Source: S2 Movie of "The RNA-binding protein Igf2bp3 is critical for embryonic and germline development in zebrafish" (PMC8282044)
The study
The authors make zebrafish lines with mutations in igf2bp3 and examine early embryos, primordial germ cells (PGCs, the precursors of the germline) and adults. Part of the work is live imaging of PGCs in embryos with and without maternal and zygotic Igf2bp3.

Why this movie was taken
It is the wild-type control for the PGC tracking. The embryo is at bud stage, about 10 h after fertilisation. PGCs are labelled by a GFP reporter carrying the nos1 3'UTR, shown in grey. Single panel, 60 frames. The methods give spinning disk imaging at 28.5°C with a 20X objective, z-stacks of 1 µm steps every 1 min for 60 min, shown as maximum intensity projections. The red dashed line at the right, labelled Midline, marks the embryonic midline. Coloured circles, lines and numbers are tracks of individual cells, added with tracking software (MTrackJ). No clock or scale bar is visible in the frames supplied.

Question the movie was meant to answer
How do PGCs in a normal embryo behave over this period, individually, relative to one another and relative to the midline?

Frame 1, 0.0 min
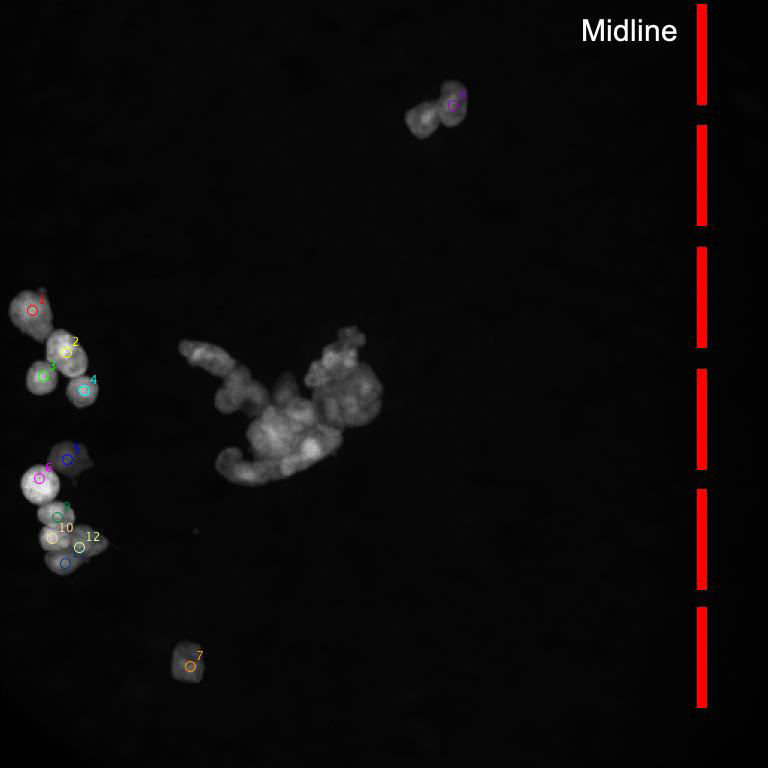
Zebrafish PGCs are set aside early by inherited maternal germ plasm, then crawl between somatic cells to reach the future gonad. Work in other zebrafish embryos shows that they advance with blebs, pressure-driven bulges of membrane, and follow the chemokine Cxcl12a through the receptor Cxcr4b, alternating directed runs with tumbling pauses. The nos1 3'UTR confines GFP to these cells because miR-430 silences such transcripts in the soma, while Dnd1 protects them in PGCs. This control asks how wild-type cells move and keep company by bud stage, giving a baseline for embryos lacking Igf2bp3.

Most tracked PGCs have already gathered into a loose lateral file of two groups well away from the midline, many touching. Cell 7 is isolated, and a pair including a tracked cell lies closer to the midline, so assembly looks incomplete. Cells 3, 4 and 6 are rounded, whereas 5 is angular and 12 tapers midline-ward, perhaps reflecting motility or merely crowding; one frame cannot show movement. The GFP level varies, probably through unequal reporter inheritance or depth. The large, lobed, untracked mass between the file and the midline has uncertain identity: crowded PGCs or other GFP-retaining material are both possible.

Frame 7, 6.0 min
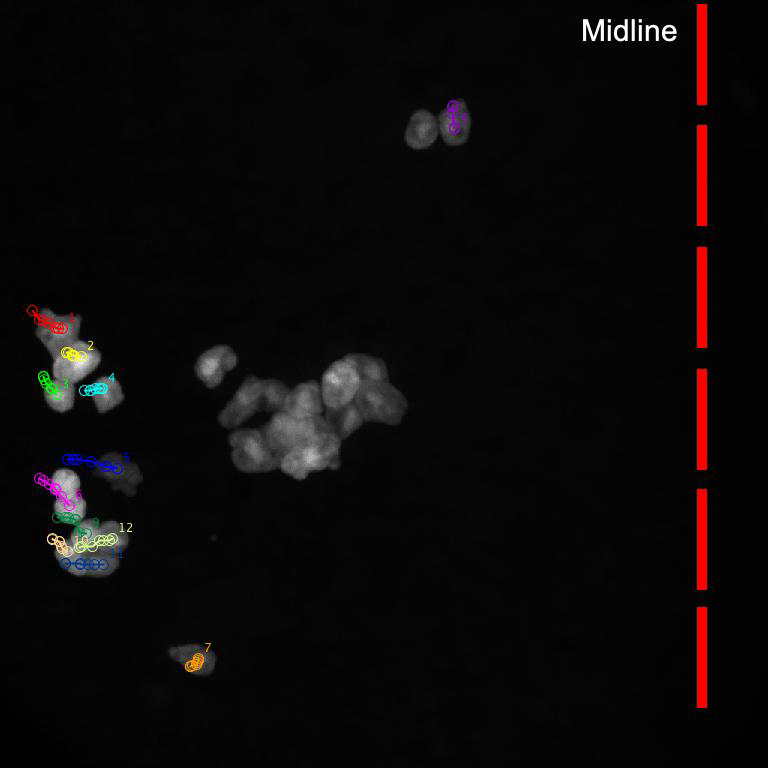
The lateral PGCs are moving toward the midline as a neighbourhood, but at different speeds, which suggests active crawling on top of tissue movement. Cells 2, 3 and 4 advance medially about as far as a small speck in the tissue between them and cell 7, so convergence or slight embryo drift probably carries part of this motion. Cell 5 travels nearly three times as far, mostly after 2 min, and leaves cell 6's side, while 11 and 12 also outpace 10. Cell 8 and its partner, nearer the midline, shift mainly parallel to it.

Cell 6 very probably divides. It is a large, smooth sphere until about 3 min, lengthens at 4 min, has a waist at 5 min and by 6 min is two rounded bodies of similar size and brightness, each about half its former area; the track follows the one next to 9. Squeezing past neighbours would not readily give two matching spheres, though no nuclear marker confirms it. In other work zebrafish PGCs divide about three times on the way to the gonad (PMC8260996). Cells 3 and 4 lose their rounded outlines without splitting, consistent with leaving a pause.

The central mass now looks more like crowded PGCs: its lateral arm shortens and separates as a cell-sized body by about 3 min, and the rest resolves into similar lobes.

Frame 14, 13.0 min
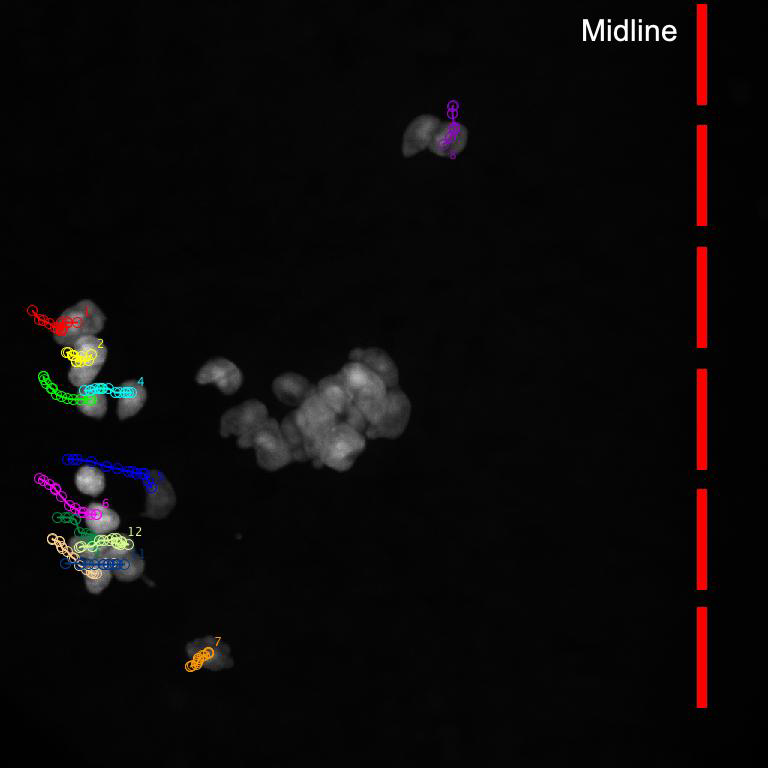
The lateral PGCs are closing the gap to the central mass, while PGCs nearer the midline do not advance. The tissue speck again moves medially, and the two bodies left by cell 6's division roughly keep pace with it. The mass's medial edge barely shifts and cell 8 drifts slightly away from the midline, so graded tissue convergence explains this better than whole-embryo drift, unless medial cells crawl against it. Cell 3 outpaces the speck and 7 lags behind, leaving room for individual crawling.

Cell 5 ends its medial run by turning to travel parallel to the midline. Two small knobs stand at its front at 7 min; one swells through 8–11 min and the body has filled it by about 12–13 min, as expected if a new bleb resets the front. Cell 7 becomes knobbly, perhaps blebbing without a stable direction.

Cell 6's two bodies part cleanly at 7–8 min and stay alike in size and brightness, so the split is lasting and overlap is an unlikely explanation. Both remain round while they drift, which fits passive carriage before they regain a front; in other work zebrafish PGCs must rebuild their front–rear axis after each division (PMC8260996).

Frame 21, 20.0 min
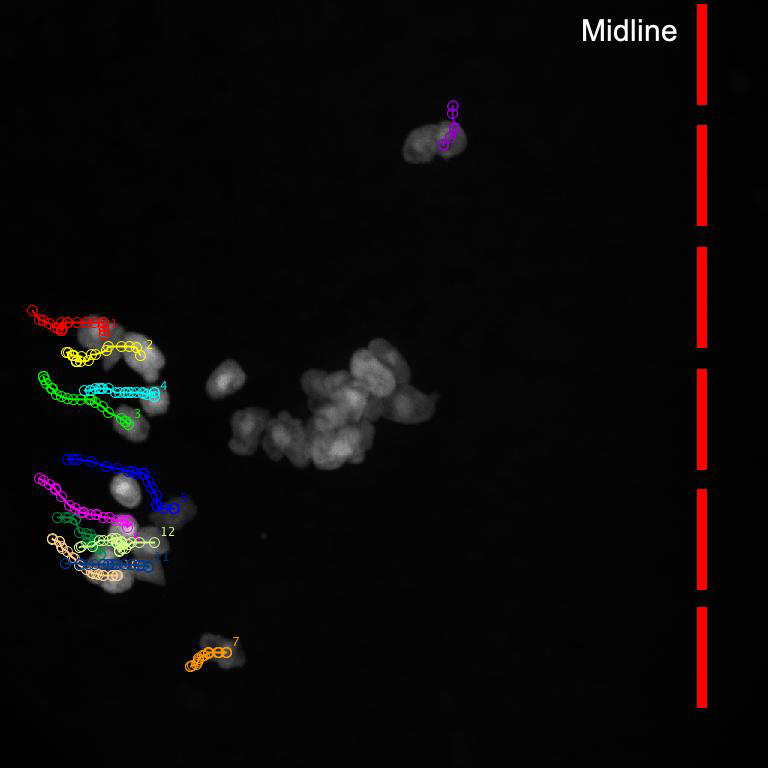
The lateral PGCs ride mostly on converging tissue, with a few adding their own crawling. Cells 1, 4, 10, 11 and 12 advance about as far as the tissue speck, whereas the solitary cell beside the central mass moves about a quarter as far and cell 8 hardly at all. This strengthens the case for a medially declining flow.

Cell 2 travels about twice as far as the speck, sliding past cell 1 to lead it. Cell 3 veers away from 4, so neighbours rearrange even as the group advances. Cell 5 finishes its detour and points medially again by about 18 min, more like repeated redirection than a committed run.

Beside 11, a narrow-necked process swells into a knob at about 14–16 min, then broadens into an angular body by 20 min, consistent with a bleb being filled by advancing cytoplasm.

The mass loosens into cell-sized bodies, and one at its medial edge tapers toward the midline. This supports crowded, individually motile PGCs, though GFP alone cannot prove identity.

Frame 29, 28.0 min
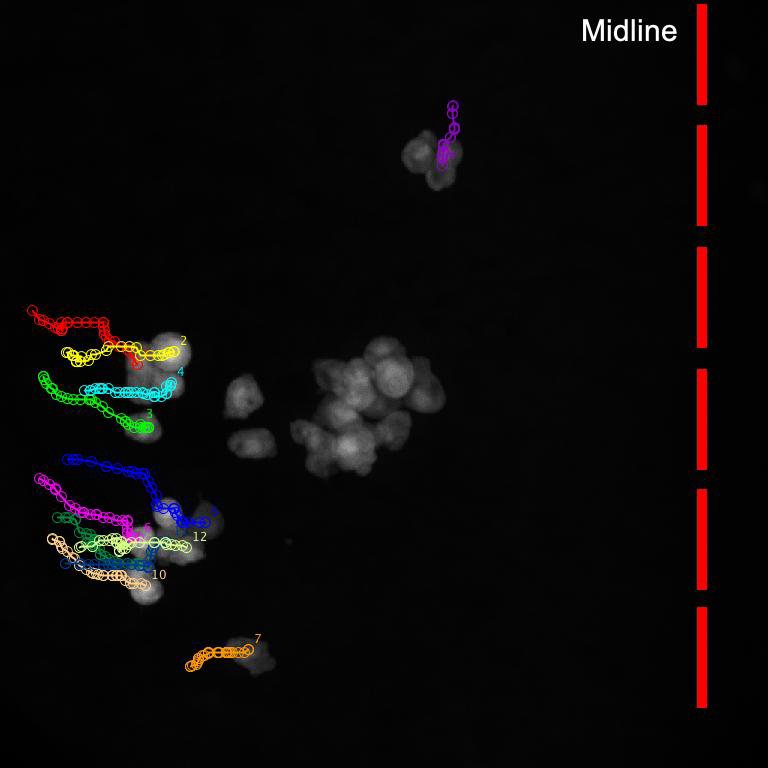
The lateral PGCs are drawing into tighter local groups as they converge, with some movements now running across the tissue flow. Cell 1 moves about as far parallel to the midline as toward it and tucks beneath 2, while 4 turns toward them after 24 min; adhesion, shared guidance or local crowding could explain this regrouping. Cell 2 loses its elongated shape and becomes a smooth sphere by about 26–28 min. Cell 11 turns alongside 12.

The two probable daughters of cell 6 now part ways: 6 falls behind the tissue speck, while its bright round sister travels well beyond the speck to reach 5. Passive carriage cannot explain both, so the sister has probably begun crawling despite its round shape.

Within the central mass, a lateral PGC-like cell stands free by about 24 min, mostly because its neighbours draw medially while it hardly advances. This further supports a crowd of separate cells.

Cell 8 or its partner extends a lobe parallel to the midline by 27–28 min, in the direction 8 is drifting. A large bleb fits, but division or a hidden cell emerging is possible.

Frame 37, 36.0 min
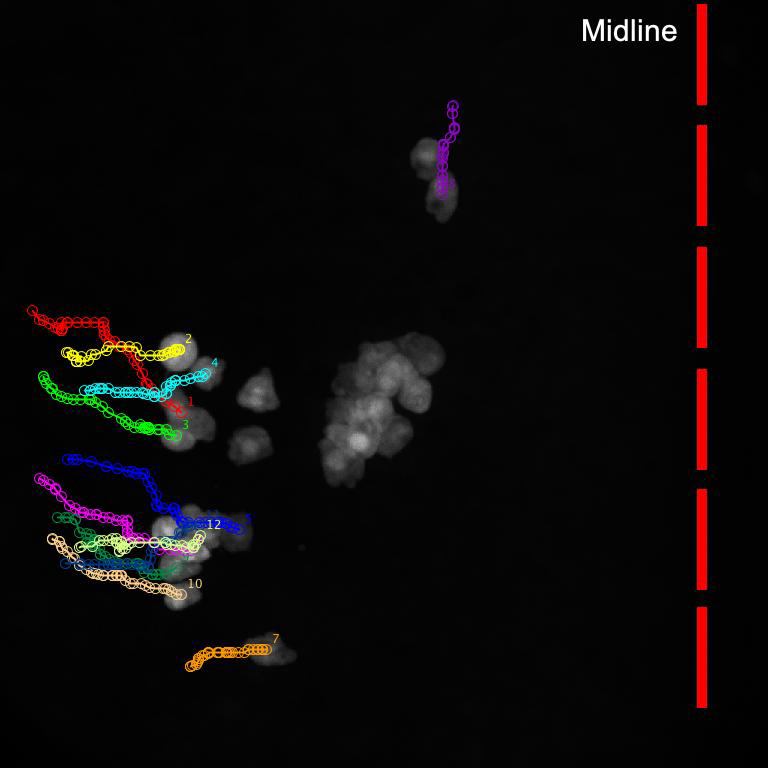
PGCs are swapping neighbours rather than settling into fixed groups. Cell 1 leaves 2 and passes behind 4 to reach 3, with its fastest step at about 33–35 min, while 4 pulls ahead of 2 toward the midline. The grouping I noted at 28 min was therefore transient, which argues against strong, lasting adhesion there.

Motility also switches on and off. Cells 4, 5 and 10 advance more than twice as far as the tissue speck, and 6, previously lagging, travels farther still. Cell 2 now trails the speck and keeps a smooth spherical outline throughout, as a cell that has stopped crawling, or is rounding up to divide, would. Cell 6's bright sister, beside 5, stops advancing, so its earlier run was probably a brief burst.

The central mass compacts as its lateral edge draws in and its medial edge holds, consistent with PGCs packing together, though overlap in projection could exaggerate this.

Cell 8's lobe becomes the cell's new position: its body follows, leaving two bodies rather than three. This favours bleb-led crawling over division, here parallel to the midline.

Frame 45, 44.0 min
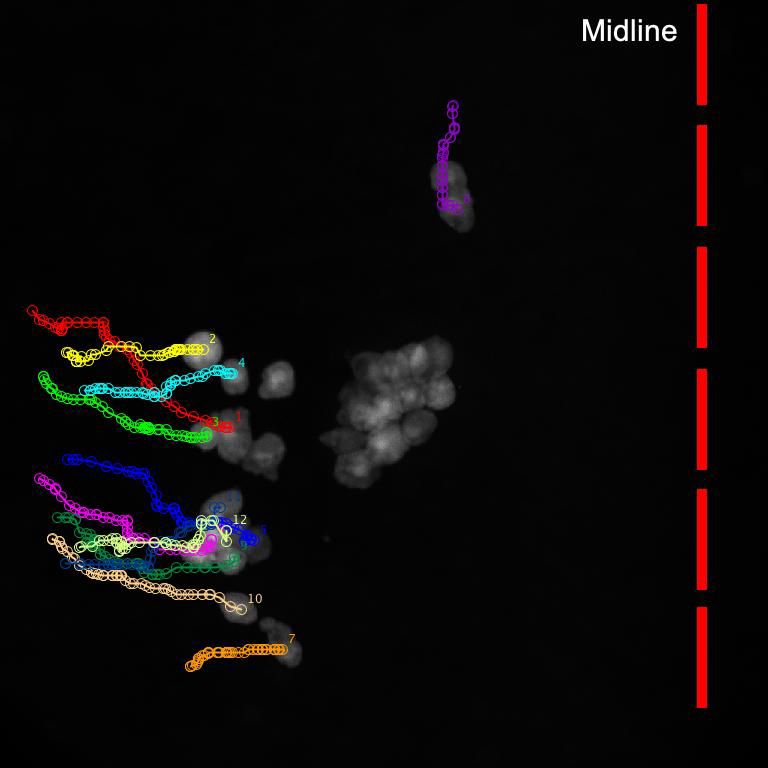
PGCs are still exploring individually as the tissue converges, so nearness to neighbours has not fixed their direction. Cells 2 and 4 match the tissue speck over the interval: 2, still a smooth sphere, as expected if simply carried, whereas 4 does most of its moving before about 41 min. Cells 9 and 10 go more than twice as far; 10 lingers with its group, then breaks away after 41 min and nears 7. Cell 5, fast earlier, now trails the speck, and 12 runs parallel to the midline before doubling back.

The PGC-like cell that left the central mass second is met by the lateral file at about 39 min, when the group with 1 and 3 comes into contact with it. It had hardly advanced since it came free, so the file came to it.

Cell 7 lags the speck but extends a narrow-necked lobe toward 10 by 43–44 min, probably a bleb that its body has not yet followed.

In the central mass, a pointed protrusion grows away from the midline from about 40 min, so at least one cell is probing against the flow. Its cell outlines are clearer, yet it stays nearly as compact as at 36 min. Cell 8 and its partner now shift medially as well as along the midline, so their earlier lack of medial progress was not a fixed halt.

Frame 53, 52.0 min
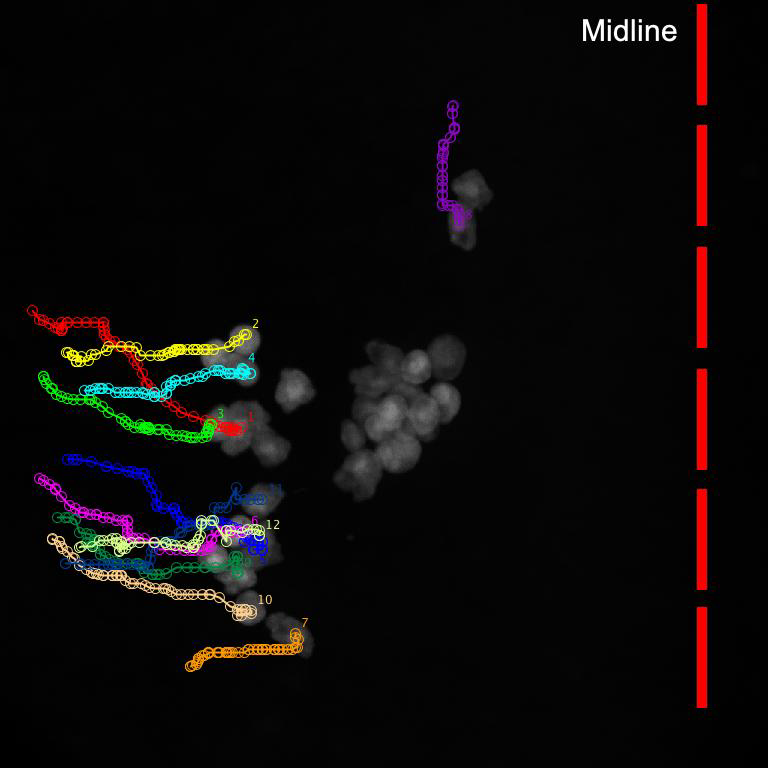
The lateral PGCs now move mostly in brief, individual bouts while the tissue keeps converging. Cell 11 advances nearly twice as far as the tissue speck, first running parallel to the midline, then turning medially after about 49 min. Cells 1, 3, 5, 9 and 10 trail the speck, so 10's earlier breakaway was another short burst.

Cell 2 very probably divides. It keeps the smooth round shape it has held since about 27 min until 46 min, broadens at 47 min and is two similarly bright, smaller round bodies by 48 min. The sequence matches cell 6's in the first minutes, although no nuclear marker confirms it. The track jumps to the medial body, so part of 2's large apparent advance is the split itself rather than crawling.

Cell 7's lobe thickens and its body turns toward it after 49 min, supporting bleb-led advance. In the central mass, the protrusion pointing away from the midline withdraws, leaving an oval cell, so that probe did not become a run. Cell 8's partner moves medially about as far as the speck while 8 barely does, probably by crawling because the mass nearby hardly shifts.

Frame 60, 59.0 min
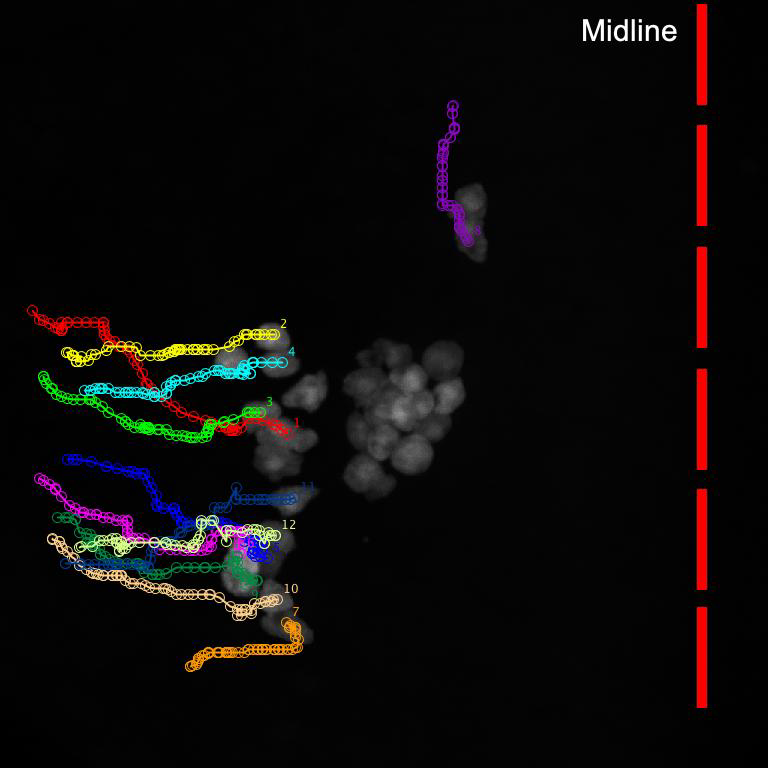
The lateral PGCs run and pause out of step even as tissue convergence continues, so each cell's motility is still its own. Cells 1 and 3 advance about three times as far as the tissue speck, fastest before about 56 min, whereas 4 stalls until then and runs afterwards. Cell 5 lags, and 7 moves away from the midline to meet 10, completing the turn its lobe began. Cell 11 tapers toward the midline as it advances, and a rounded knob, probably a bleb, appears beside 1 at 58–59 min.

The two probable daughters of cell 2 separate further: the tracked one outruns the speck while the other about matches it, so sisters do not share one motile state, as was also true of cell 6's pair.

Over the hour, the lateral file has closed most of its gap to the central mass without joining it. The mass has hardly moved in these last minutes, but over the hour it advanced about half as far as the speck, so the file closed the gap by moving faster. Cell 8 has travelled mainly parallel to the midline. Wild-type behaviour here is collective convergence with individual, reversible crawling and changing neighbours.

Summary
Wild-type PGCs approach the midline by riding converging tissue and adding short bouts of their own crawling. At 0 min a lateral file, a crowded central mass and a medial pair lie on one side. Over the hour most lateral cells advance roughly 1.2 to 1.5 times as far as the tissue speck. Carriage could therefore supply most of their net progress, and the excess may include faster lateral flow as well as crawling.

Crawling shows best in departures from neighbours: cell 5's run and turn (0–13 min), cell 1's crossing from 2 to 3 (28–36 min) and cell 7's turn toward 10 (43–59 min). Lobes that bodies later follow, at 5, 8 and 7, suggest bleb-led movement. Two cells, 6 (4–7 min) and 2 (47–48 min), very probably divide on the way.

The central mass moves about half as far as the speck over the hour and changes from branched to compact. The gap narrows partly because two PGC-like cells left the mass and now border the file.

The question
The movie answers this partly. Individually, PGCs alternate pauses, runs and turns, and some round up and divide. Relative to one another, they stay a loose neighbourhood but swap partners, as cell 1 shows between 13, 28 and 44 min. Relative to the midline, every lateral tracked cell ends closer (0 versus 59 min), without reaching it. Cell 7 gains least among them, and 8 travels mainly parallel to the midline. The tracks combine crawling with tissue flow, and one speck of unknown depth cannot separate these cell by cell. One embryo, projected depth and untracked cells in the mass also limit the baseline, and there is no mutant here for comparison.

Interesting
1. Cell 8 and its partner stay together all hour, while lateral contacts change, and approach the level of the central mass. They could be adhering sisters or share a guidance cue. I am confident of the association, but not its cause. Photoconverting one cell, imaging E-cadherin and mapping Cxcl12a would test this.

2. The mass loses two PGC-like cells laterally (at about 3 and 22–24 min), yet its remainder becomes compact by 36 min and stays so to 59 min. Contact may hold cells there while those at the edge can leave, or a local attractant may retain them. The file first touches the second of these cells at about 39 min. The separation is fairly certain, the mechanism speculative. Mosaic nuclear labels and reduced E-cadherin or Cxcr4b function in PGCs could distinguish these.

3. Cells 6 and 2 each go from a smooth sphere through a lengthened shape to two similarly bright bodies within a few minutes (by 6–7 and 48 min). Cell 2 is round for some 20 min first and falls behind the speck or is merely carried. In other work zebrafish PGCs divide about three times during migration and rebuild their polarity afterwards (PMC8260996). Here the sisters soon move independently: 6's partner runs to cell 5 while 6 lags. I am confident of division, less so that the whole round phase is mitosis rather than a pause. A histone reporter and full z-stacks would decide.

